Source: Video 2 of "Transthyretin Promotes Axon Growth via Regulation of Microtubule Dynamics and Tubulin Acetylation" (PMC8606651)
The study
The authors ask whether transthyretin (TTR), a plasma and cerebrospinal fluid protein, affects microtubule dynamics in mouse peripheral sensory axons. They use cultured dorsal root ganglion (DRG) neurons and sciatic nerves.

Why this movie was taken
Videos 1 and 2 are cited together for growth cones of wild-type adult mouse DRG neurons, untreated or given recombinant wild-type human TTR (300 µg/mL, 12 h). The file has no descriptive caption or label; from the order, this is probably the TTR-treated one, but that is unsure. Neurons were transfected with a truncated EB3-GFP, which accumulates at microtubule tips; moving spots (comets) report growing microtubule ends. Single panel, spinning disk confocal, shown in inverted grey so that signal appears dark. Methods state 60 frames in 2 min (about 2 s per frame), at 37°C. No clock or scale bar is visible in the frames shown.

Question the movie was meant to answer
How do EB3 comets behave in the growth cone (number, speed, distance travelled, lifetime), and does this differ with TTR?

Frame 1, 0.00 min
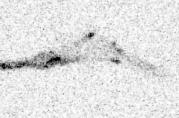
This is the tip of a sensory axon from an adult mouse DRG neuron, where a microtubule bundle running along the shaft splays into the flatter growth cone. Known from other work, axonal microtubules point their plus ends mostly toward the tip; a few escape the central bundle and probe the actin-rich periphery, growing, pausing and collapsing, which helps steer and consolidate advance. EB3 recognises the GTP-like tubulin cap at a growing end and leaves as that lattice ages, so truncated EB3-GFP marks ends that are polymerising and fades when they stall. The experiment asks whether TTR alters how many ends grow, how fast, how far and for how long.

At this moment EB3 is concentrated in the axon shaft and in a swelling at its end, probably the growth cone's neck or central domain, where a dense streak may be several overlapping ends. Beyond it, the thin cytoplasm holds only faint, probably unbound reporter, plus a few separate spots near its margins, and it tapers into a dim distal process. These spots are likely plus ends of pioneer microtubules reaching the periphery, but one frame cannot show growth: only directed movement would distinguish comets from static accumulations. Nor can it reveal a TTR effect, especially with treatment uncertain.

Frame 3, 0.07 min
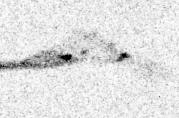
Several microtubule ends are now clearly polymerising toward the axon tip. The dense EB3 streak in the neck condenses into a compact patch and advances in two similar steps toward the thin cytoplasm, so it is at least one true comet, probably several ends growing together along the bundle.

Other ends behave differently. The spot on the upper margin loses EB3 without advancing, fading at 2 s and dispersing by 4 s. This suggests its GTP-like cap was lost as growth paused or collapsed, perhaps at the edge, although the end could have left focus. At the distal side, three separate spots give way to one dense, tailed accumulation where the cytoplasm narrows into the dim process. At least one end probably grew there beside another, while the uppermost lost its EB3; their identities are unsure. A small new spot ahead of the neck may be a rescued or newly growing end, but needs further frames.

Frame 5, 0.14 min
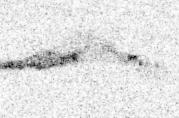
Microtubule growth is continuing toward the axon tip, but it is now spread over more ends. The dense distal accumulation advances by two nearly equal steps into the narrowing process. That is the steady motion expected of plus ends adding tubulin, and the paler trailing portion seen partway suggests a second end close behind.

By 0.14 min two small EB3 spots appear farther out. Reaching even the nearer one from the accumulation would take roughly three times its step, so these are probably other ends, newly rescued, regrowing or come into focus, rather than fragments of it.

The neck patch also advances, but loses much of its density and becomes broader and more mottled. Its ends are probably separating or losing their caps, though defocus could contribute. The small spot ahead of the neck, uncertain before, creeps outward and nearly vanishes, consistent with a brief growth episode that is ending. No TTR effect can be judged without a comparison.

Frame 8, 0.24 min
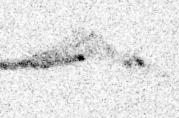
Microtubule ends in the neck keep polymerising toward the growth cone, but more slowly than at the start: their EB3 front covers about half as much ground per frame as before. EB3 there gathers again by 0.17 min, thins into a streak at 0.20 min, then condenses into the densest patch so far at 0.24 min, slightly farther forward. Because the patch advances through the dimming, the flicker does not mean that its ends lost their caps for good. Several ends probably travel along the same bundle and alternately spread out and overlap, though small focus changes could add to it. Dimming in one frame is therefore weak evidence of catastrophe.

The distal accumulation behaves in a similar way. It loses most of its compact EB3 at 0.17 min, is marked again slightly ahead of its old place at 0.20 min, and takes a longer step outward as it becomes denser at 0.24 min. The same end probably grew on through a weak-cap interval, although a follower replacing it would look alike. A second, weaker group sits behind it and also moves outward by 0.24 min, probably a follower on the same route. Of the two spots farther out, the nearer stays almost in place until the advancing end reaches it, so it was probably a paused end; the farther one is lost.

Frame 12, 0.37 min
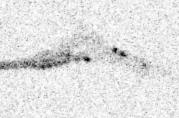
Microtubule growth fades in the distal process and appears on a new route along the growth cone's upper distal margin, while the neck ends keep growing steadily. The two distal groups take one more short step, the rear one briefly dense at 0.27 min. Both then lose most of their EB3 by 0.34 min with little further advance, so these ends probably stalled or shrank; only a faint spot remains there.

Behind them, EB3 gathers at one point on the margin at 0.34 min, and by 0.37 min marks two dense spots in file. They are too far back to be the old groups without a sudden reversal, so they are probably follower or rescued ends sharing a track; their growth needs further frames.

The front of the neck ends moves forward in short, nearly equal steps, and its pace holds while the EB3 dims, spreads and condenses again. A dense spot beside them at 0.34 min is much weaker 2 s later, too brief to call growth. At the upper apex, EB3 stays in place and fades, consistent with an end halted at the edge.

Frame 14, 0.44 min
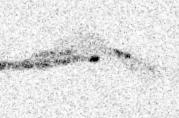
The microtubule ends at the front of the neck quicken slightly as they leave the bundle. Their EB3 patch moves out in two nearly equal steps, becoming denser and longer by 0.44 min. Because the pace does not rise with density between these steps, a second end has probably joined or overlapped the first, rather than one end growing faster, though focus may contribute.

The two ends on the upper distal margin confirm directed growth with one similar step, so they were true comets. They then hardly advance as EB3 thins, especially on the rear one, which suggests a pause; 2 s is too short to call it catastrophe. The faint distal spot corrects my last reading: it takes two further outward steps while dimming, so at least one end there was probably still growing as its cap weakened.

Behind the neck front, EB3 becomes dense again at 0.41 min, a little ahead of where the spot beside the neck ends stood at 0.34 min, then fades without further advance. This is probably the same end after a short growth episode in which its cap weakened and recovered, though a second end cannot be excluded.

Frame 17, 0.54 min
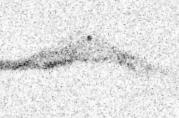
The microtubule ends that were leading into the growth cone slow down and lose their EB3. They had advanced almost without interruption since the first frame, about 30 s, so this ends a long run rather than a brief one. The neck-front patch shrinks as it makes one small advance by 0.47 min, barely moves by 0.51 min, then loses its compact EB3 by 0.54 min, when only faint mottling remains at its site and ahead of it on the same line. Slowing together with cap loss points to a pause or catastrophe, although some ends in the patch may simply have separated.

On the upper distal margin, the pause was brief: the leading end advances slightly at 0.47 min. By 0.51 min the dense EB3 lies farther back, probably marking the follower while the leader's cap weakens, and by 0.54 min only diffuse mottling remains there.

At the upper apex, a compact EB3 spot appears at 0.51 min without a visible approach and hardly moves afterward. An end may have been rescued near the edge or come into focus, but growth is unproven. Its persistence argues against uniform defocus causing the losses elsewhere.

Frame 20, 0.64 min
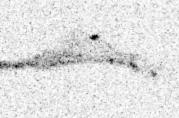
Microtubule growth resumes in the distal growth cone while the neck stays quiet. The clearest growing end is in the dim distal process, where a faint EB3 accumulation sharpens at 0.58 min and takes two short outward steps by 0.64 min. Just behind it, mottled EB3 gathers into a dense, elongated accumulation, probably ends rebuilding caps or followers overlapping on this route; its advance rests on only the last step.

Along the lower margin, a dense EB3 spot with a faint tail appears at 0.58 min on the line of the earlier neck run, a short way ahead of where that run lost its EB3 4 s before. It is probably one of the same ends, which grew on under a weak cap and then recovered it; a different end on the shared track is also possible. It then advances only slightly while weakening.

The apical spot broadens and fades until 0.61 min. At 0.64 min a much denser, elongated EB3 patch appears slightly farther along that margin. Rescue, a second end arriving or refocusing could explain it; sustained growth is unproven. EB3 in the neck remains diffuse, with no clear new run.

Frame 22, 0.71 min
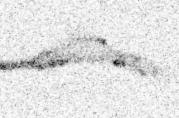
Microtubule growth now carries ends along both margins of the growth cone, while the most distal run stops. The apical patch takes two directed steps along the upper margin toward the distal process, so an end there was truly growing. By 0.71 min it has dimmed, with faint EB3 trailing behind it, probably a comet tail or weak followers.

The lower-margin end, slow until now, jumps forward by 0.68 min. Its EB3 then spreads into a dense rear spot and a weaker one ahead, probably a leader and a follower on the same track, though the rear spot could be a paused end. The elongated accumulation farther out keeps advancing as its EB3 thins, so growth there probably continued on a weaker cap. On the opposite side of that process a weaker spot sharpens at 0.68 min and dims again, with no clear advance yet.

The outermost end loses its compact EB3 by 0.68 min, consistent with pause, catastrophe or leaving focus. EB3 gathers along the neck's lower side, possibly a new cohort, but no advance is visible yet.

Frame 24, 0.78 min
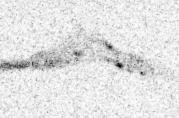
The microtubule end on the upper margin keeps polymerising toward the distal process. It takes two more steps along the edge, its EB3 becoming densest at 0.75 min and thinning by 0.78 min while the end still advances. This is the clearest sustained run here, and shows again that comet density and pace need not change together.

On the lower margin, the dense EB3 makes smaller steps, and by 0.78 min it has a faint group behind it. A slowly growing end that keeps its cap, or followers replacing a stalled leader, could explain this.

Farther out, the elongated accumulation disappears at 0.75 min, and a compact spot occupies nearly the same site 2 s later. The end that was advancing there probably paused, then regained EB3 or was replaced. On the opposite side of the process, the spot first seen at 0.68 min becomes densest at 0.75 min only slightly farther out and is faint again by 0.78 min, consistent with a slow end whose cap comes and goes.

The possible neck cohort disperses without a visible advance. A new spot ahead of it has no traceable approach, so its growth is unproven.

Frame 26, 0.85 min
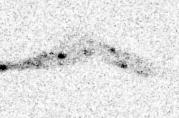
Microtubule growth is building again in the neck, after a quiet spell, while the distal ends slow. The end ahead of the neck, whose growth I called unproven, takes two outward steps and so was truly polymerising; its EB3 stretches and then breaks into faint mottling by 0.85 min, suggesting a weakening cap or separating ends.

Behind it, a compact EB3 spot appears at 0.81 min without a traceable approach, then advances one step while becoming denser and longer. This is probably a follower, perhaps rescued in the bundle or joined by a second end. Another dense EB3 accumulation enters view in the axon shaft, a possible later cohort whose growth is not yet established.

The upper-margin end still creeps forward, in short steps. The lower-margin end also advances modestly, its EB3 densest at 0.81 min and weaker afterward, which favours slow growth over a stall. Farther out, the compact spot is lost at 0.81 min, and only diffuse EB3 returns, consistent with a pause or catastrophe.

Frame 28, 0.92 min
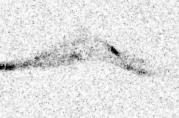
Microtubule growth now continues from the axon shaft into the neck. The shaft accumulation, whose growth I left open, moves toward the growth cone and by 0.92 min has another dense EB3 group close behind it. These are probably successive plus ends using the same bundle, which would supply later growth.

The neck follower takes two similar outward steps while its EB3 changes from a compact spot to a thin, diffuse patch. It was therefore still polymerising as its cap weakened or several ends separated. The end ahead of it drifts slightly outward as faint mottling, then can no longer be followed.

On the upper margin, EB3 becomes much denser and longer almost in place, with only its front edge slightly farther on. A follower probably caught up with a slow leader there, though regained cap or refocusing could contribute. The lower-margin end advances, then slows as its EB3 thins. Farther out, EB3 gathers again without clear progress, suggesting paused or rescued ends rather than a proven run.

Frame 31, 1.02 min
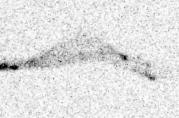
Growth of the microtubule end on the upper margin is now sustained: its EB3 front takes three short steps toward the distal process. The comet first lengthens, then shrinks into a smaller, compact spot while still advancing, as if a follower dropped away or the cap shortened. This weakens my idea that the earlier brightening marked a follower catching a slow leader, since refreshed growth of one end would fit as well. The faint line behind it may be residual EB3 along that microtubule's track.

Farther out, the diffuse EB3 creeps outward and condenses into a dense spot by 1.02 min, so at least one end there was probably growing. The lower-margin EB3 moves a little farther but is no longer compact, suggesting a pause or catastrophe. In the middle of the cone, a faint EB3 patch lies in line with the end that had run ahead of the neck and moves outward in small steps; that end was probably still growing on a weak cap.

In the shaft, the front EB3 group dims at 0.99 min while barely moving, then is dense again one step farther on, with the second group close behind. These ends therefore advance slowly and unevenly rather than staying put, but they have not yet reached the neck. A dense spot at the neck entrance at 0.99 min has no traceable run, and the former neck cohort has dispersed.

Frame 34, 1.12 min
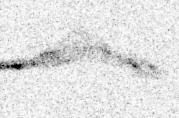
The microtubule end on the upper distal margin keeps polymerising and crosses into the narrowing process. Its EB3 spot barely moves at first, then takes two progressively longer steps while dimming and stretching. The end may have sped up, but by 1.12 min a paler rear portion lies close to the spot's previous position, so a second end emerging ahead could exaggerate the last step.

Farther out, the end I called probably growing loses its compact EB3 by 1.05 min, leaving mottling that spreads outward, consistent with a weakening cap or separating ends. On the opposite side of that process, another EB3 spot becomes denser by 1.08 min yet only creeps outward, suggesting slow growth or a nearly stalled end that recovered its cap.

In the shaft, the two EB3 groups merge into one dense accumulation with little net advance. EB3 also forms a streak along the neck's upper side, becoming broader by 1.12 min. This may be a new cohort splaying from the bundle, but no single end can be traced from the shaft.

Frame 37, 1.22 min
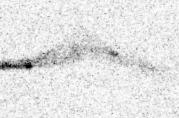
Microtubule growth now brings the shaft cohort to the neck entrance. The dense shaft EB3 advances throughout; it stretches by 1.19 min, then condenses at its leading edge by 1.22 min. Its front advances in shortening steps while its rear catches up, so several ends were probably staggered along the bundle, with the trailing ones catching the leaders or losing their caps. More EB3 fills the shaft behind it, probably further followers.

Earlier ends are fading. The dense end in the narrowing process loses its compact EB3 by 1.15 min, consistent with pause or catastrophe, and the spot beyond it thins into a streak with almost no advance. The streak on the neck's upper side breaks up without a traceable run.

On the upper distal margin, another end takes the same route: its faint EB3 hardly moves at first, then steps farther and condenses by 1.22 min, with a faint tail behind. It is probably the faint end that crossed the middle of the cone from ahead of the neck, so this route is fed from the neck as well as from the apex. The weaker signal at 1.19 min may partly reflect focus.

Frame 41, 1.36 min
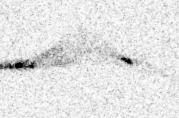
Microtubule growth becomes concentrated in the distal process, while in the shaft the cohort stalls at the neck entrance and a dense EB3 group moves back toward the cell body. The distal end on the upper-margin route first pauses, its EB3 becoming diffuse. At 1.29 min EB3 marks separate ends: a compact spot well ahead, a weaker one beside it that is not seen again, and a fainter streak near the original site. By 1.32 min a dense patch fills the gap up to the leading spot, then advances and lengthens into the strongest distal accumulation so far. The follower probably caught a slow leader and both resumed growth, though cap recovery or refocusing could contribute.

In the shaft, EB3 spreads to the upper side of the bundle at 1.25 min. From there the densest group moves step by step toward the cell body, staying compact, while a weaker front remains at the neck entrance. Its pace is close to that of the forward comets, so this is probably a plus end growing backward, on a minus-end-out microtubule or one that turned at the entrance. In adult DRG neurons such comets are rare, about 2% [PMC12876149]. Followers gathering behind stalled ends could imitate it, but would have to light up in regular sequence. The neck shows only diffuse EB3, without a traceable run.

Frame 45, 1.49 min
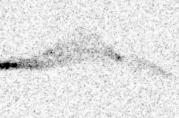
Microtubule growth is being renewed from the axon shaft as the leading ends die down and the backward-moving end meets the newcomers. The stalled front at the neck entrance barely moves until 1.42 min, then loses its compact EB3, and faint EB3 forms an arc along the neck's upper side. Some ends may have splayed from the bundle there, but the spot present by 1.49 min cannot be traced to them.

The dense shaft group keeps moving toward the cell body at nearly its former pace, dimming as it goes. A new dense group enters from the cell-body side at 1.42 min and advances forward, and from 1.46 min the two can no longer be told apart. The steady run, now about 12 s long, strengthens the reading of a plus end growing backward past forward-growing ones, rather than a static queue.

In the distal process, the strong accumulation thins almost in place, consistent with pausing ends losing their caps. Farther out, a compact spot at 1.42 min stretches outward while fading, probably a brief run on a weakening cap. Behind, EB3 gathers into a spot at 1.49 min, perhaps a follower or rescued end, with growth unproven.

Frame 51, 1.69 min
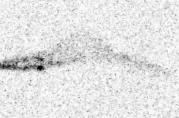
Microtubule growth from the axon shaft now reaches the neck, with ends splaying onto at least two tracks. The dense shaft cohort keeps advancing along the lower side: one long step, then shorter, similar ones, with a brief near-halt around 1.63 min. As it moves, the block of EB3 breaks into a compact leading spot and weaker groups behind, probably because ends that overlapped in the bundle separate or lose their caps. By 1.66 min a second spot sits beside the leader on the upper side and creeps forward, likely another end fanning out. The shaft behind thins, so fewer ends are following for now.

Ahead, EB3 appears along the lower neck at 1.56 min and its front lengthens outward while staying faint, consistent with growth on weak caps. The upper-neck spot disperses by 1.59 min without advancing.

The distal end, whose growth I left open, does move outward, slowly at first and with one longer step by 1.66 min, while its EB3 fades, recovers and fades again. It was therefore growing at less than the pace of the neck ends, with a cap that weakened and recovered; focus could contribute to the flicker. Near the far end of the process, faint EB3 reaches its most distal point at 1.63 min and is then lost, perhaps the weak end seen there earlier, but it is too dim to be sure.

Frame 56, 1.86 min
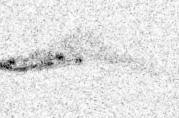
Microtubule growth now carries ends from the neck into the growth cone, while the distal process goes quiet. The upper-side end, which had only crept forward, becomes a sustained run: its EB3 condenses by 1.76 min, stretches at 1.83 min and is compact again by 1.86 min, advancing throughout in uneven steps. Ahead on the lower side, the faint EB3 front moves outward in similar steps through 1.83 min, then condenses with little further advance. That supports growth on weak caps, with a cap rebuilding or ends overlapping at the last step.

The dense lower-side leader takes one short step, slows and loses its compact EB3, consistent with pause or catastrophe. In the shaft, another dense group enters and advances, so the thinning of followers I noted was brief.

A dense spot appears at the upper distal margin at 1.73 min without a visible approach, stays put and fades within about 6 s. An end may have been briefly rescued there or come into focus, but it shows no growth. The slowly growing distal end has lost its compact EB3 and does not regain it, so that run has ended.

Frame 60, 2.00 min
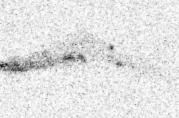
Microtubule growth reaches the distal process again, so the quiet spell there was brief. An EB3 spot gathers where the cytoplasm narrows at 1.90 min, barely moves at first, then takes a longer step and a shorter one outward: an end that was rescued or came into focus, then grew. A second spot on the upper distal margin appears only in the last frame, where faint EB3 lined that edge 2 s earlier, so its growth is unproven.

In the neck, the upper-side end keeps polymerising. Its EB3 stretches, vanishes at 1.97 min and returns about two steps farther on, so it probably kept growing unseen. The end ahead of it and the distal spot stay compact in that same frame, so a loss of focus across the whole cone does not explain the gap; a weak cap or a small local change in height could. The end ahead slows as its EB3 compacts and dims, and its front edges forward only at the close. The shaft group becomes diffuse without a traceable run.

Ends therefore keep renewing along shared routes to the last frame, but a TTR effect needs measured tracks and untreated controls.

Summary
In this sensory axon tip, microtubules in the shaft bundle extend plus ends through the neck into the growth cone. EB3 marks those ends while they keep a GTP-like cap. Most traceable growth ran toward the tip. The neck ends advanced almost without a break to about 0.51 min, lost compact EB3 for one frame, and probably continued along the lower margin to about 0.92 min. A second long run began as a nearly still spot at the apex, followed the upper margin from 0.64 min and entered the distal process by 1.12 min. A fainter end probably crossed the middle of the cone from 0.78 min to the same margin by 1.22 min. A shaft cohort reached the neck entrance by 1.22 min and stalled; a dense EB3 group then moved back toward the cell body until about 1.46 min, probably a plus end growing backward. A new cohort entered at 1.42 min and fed ends that splayed into the neck by 1.69 min. One of these probably kept growing to 2.00 min, as another end grew in the distal process. The cone's overall extent changed little, so rapid turnover of growing ends accompanied no obvious advance. Pauses, catastrophes and focus losses often could not be separated.

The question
The movie answers the first part partly and the TTR comparison not at all. I could usually pick out only a handful of distinct comets at once, with overlap hiding others in the shaft. Many compact spots lasted one to a few frames (about 2–10 s). The longest runs lasted about 30 s (neck), or about 55 s if the lower-margin end is its continuation, and about 30 s on the upper margin after some 8 s nearly still at the apex. The longer of these covered roughly two-fifths of the visible field. Step sizes were uneven, but the average pace of the main forward runs fell within a narrow range, with a slower end in the distal process. Without a scale bar I give no speeds. The companion Video 1, also without a treatment label, shows longer unbroken forward runs on separate tracks and no comparable backward run. One movie of each kind cannot show a treatment effect; that needs blinded tracking of many treated and untreated cones.

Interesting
First, EB3 spots repeatedly used the upper distal margin and the start of the distal process (0.37–0.44, 0.68–1.12, 1.22–1.36, 1.49–1.66 min, possibly 2.00 min). Existing microtubules or actin bundles may guide successive ends. Reuse is fairly certain, the mechanism a guess; co-image tubulin and actin, then perturb actin mildly.

Second, a dense EB3 group left the neck entrance toward the cell body at an even pace (about 1.25–1.46 min), close to that of forward comets. I favour a plus end growing backward, on a minus-end-out microtubule or one that turned back, with moderate confidence. Such comets are known but rare in adult DRG neurons, about 2% [PMC12876149]; in DRG growth cones 82–88% of comets run forward [PMC6056669]. A queue of followers lighting up in sequence is the main alternative; faster imaging with sparse tubulin labelling could separate them.

Third, comet density and pace often changed independently: EB3 became denser at 0.44 min without faster steps, and an end kept advancing as EB3 thinned at 0.78 min. Cap size, overlapping ends or focus could explain this. I am confident of the pattern but not its cause; volumetric imaging of EB3 with sparsely labelled tubulin would test it.

